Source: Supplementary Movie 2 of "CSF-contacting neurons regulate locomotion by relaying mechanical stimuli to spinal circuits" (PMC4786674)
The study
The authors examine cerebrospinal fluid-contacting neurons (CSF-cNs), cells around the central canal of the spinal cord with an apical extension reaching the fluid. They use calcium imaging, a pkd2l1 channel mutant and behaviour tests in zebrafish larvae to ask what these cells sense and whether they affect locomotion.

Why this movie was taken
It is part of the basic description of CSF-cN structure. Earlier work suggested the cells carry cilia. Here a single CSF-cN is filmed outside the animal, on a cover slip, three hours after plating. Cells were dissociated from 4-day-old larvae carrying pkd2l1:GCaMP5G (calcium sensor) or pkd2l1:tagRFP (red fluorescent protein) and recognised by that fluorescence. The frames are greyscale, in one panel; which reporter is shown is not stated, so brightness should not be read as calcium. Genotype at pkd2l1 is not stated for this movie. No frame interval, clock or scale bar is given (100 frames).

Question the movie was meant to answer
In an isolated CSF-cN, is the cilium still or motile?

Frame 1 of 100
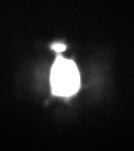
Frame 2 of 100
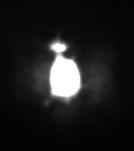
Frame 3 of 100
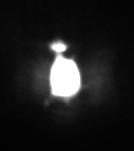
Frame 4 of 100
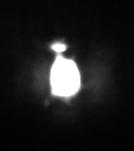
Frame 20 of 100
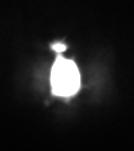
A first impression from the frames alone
A sensory neuron's apical filament beats persistently with the cell reportedly isolated on a cover slip. Seen: the filament leans toward the soma-shoulder stump (frames 12, 20, 46, 71, 90), stands upright (2, 97, 100) and tilts to the far side (8, 86), while the soma, neck and bulb underside keep their outlines. The postures return from the first frames to the last without clear loss of reach. Inference: this is a motile cilium driven from within the cell, probably by axonemal dynein, needing neither canal flow nor beating neighbours. It is notable because the cell is a neuron proposed to be a sensor, so its antenna would move itself and add self-generated motion to whatever it senses.

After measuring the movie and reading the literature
Spinal sensory neuron's cilium beats regularly
In this one cell the thin filament really does swing rhythmically through the whole movie, which is what the authors made the movie to show, but the movie cannot prove what drives the filament or that the cell was isolated.

CSF-contacting neurons project a bulb with microvilli and one cilium into the fluid of the spinal canal. The first reader saw the thin filament on this bulb lean, stand and tilt repeatedly, and inferred a self-driven motile cilium that needs no canal flow or neighbours.

What the movie cannot test comes first. It has no ciliary marker, tracer beads, fixed cells or motor mutants, and no clock. So the driving force, the beat rate and independence from flow are not established here.

The observation is correct, for one cell of one. All ten named frames show the posture claimed, at about +40, -7 and -18 degrees. The filament sweeps 7-9 pixels roughly every 2.6 frames, a rhythm never reached in 2,000 shuffles, with similar reach from first third to last. Power at the beat rate is strong in the filament and not significant in soma, neck, bulb or stump.

One measurement went against my first wording. The soma is not perfectly still: it wobbles by 0.03 pixel, regularly, at another rate. I tested whether this is recoil from the beat and found no support. Its source is unknown, and it is far too small to make the filament appear to swing.

A self-driven cilium remains the best explanation, by inference. The paper shows a single marked cilium and a 9+2 core in such cells, and a second film shows one more cell with a swinging filament, while its surround does not follow. Movie 3 cannot show cilia.

Isolation rests on the caption. Glow flanks the soma more than it lies above or below, as labelled neighbours would look, while the film captioned in vivo shows one round cell without visible tissue. The two may be interchanged, at about even odds; my test of the glow was inconclusive. If they are interchanged, the other film carries the claim about isolated cells.

The paper states the finding outright in a section heading and in this movie's legend, and reports beating in three pkd2l1-mutant cases in vitro. Later papers repeat it, and self-motion of a sensory cell's cilium is discussed for hair cells. What is left as new is a rhythm in cycles per frame from one cell, and a doubt about captions. The result is real and ordinary.

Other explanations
Flow or a neighbour's beat moving a passive filament (about 5%): for, no beads and isolation unproven; against, regular over 100 frames and nothing else follows at the beat rate. Not excluded.

Microvillus or filopodium rather than cilium (about 2%): for, an apical brush is present and there is no marker in this film; against, the large regular swing.

Vibration, display or codec (<1%): a real 0.03 px wobble exists at 0.21 cycles/frame, but it is far too small, at another rate and not locked to the beat. In Movie 1 the compression refresh is every 12 frames, whereas the stroke is about every 8.

On isolation: captions correct, glow merely scatter, aperture or debris on the cover slip (about 50%). For: shared left-right fluctuations. Against: side-weighted shape and the round, tissue-free cell in Movie 1.

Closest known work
Nearest: PMC4786674 (source, opened): same film, same conclusion. Left as new: only a rhythm in cycles per frame for one cell.

PMC6143598 (opened, passages): says CSF-cNs have a motile cilium that may contribute to sensing; records isolated CSF-cNs; no beat measurement in the passages read.

PMC10617989 (opened, passages): CSF-cN motile kinocilium, citing the source; central-canal cilia 11.6-11.8 Hz, not CSF-cN-specific.

PMC6493769 (opened, passages): apical extension has one motile cilium.

PMC13108966 and PMC13143272 (opened): spontaneous kinocilium beating in some bullfrog vestibular hair cells, about 5-10 Hz, and the problem of self-motion for sensing; different cell.

PMC4660584 and PMC8387018 (abstract openings only): motile sensory cilia in fly hearing; theory that cilium motility aids chemical capture.

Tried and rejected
Drift, repeated frames and vibration as the cause. Loss of reach: not found. Soma wobble as recoil from the beat: suggested by its frequency near the aliased second harmonic, not supported (p=0.35). Glow fluctuations as a test of neighbouring cells: inconclusive; last/first brightness 0.986 left, 1.023 right, r=0.37. Frequency changes between windows and speed comparison between movies: not interpreted, because of coarse sampling and no clock.

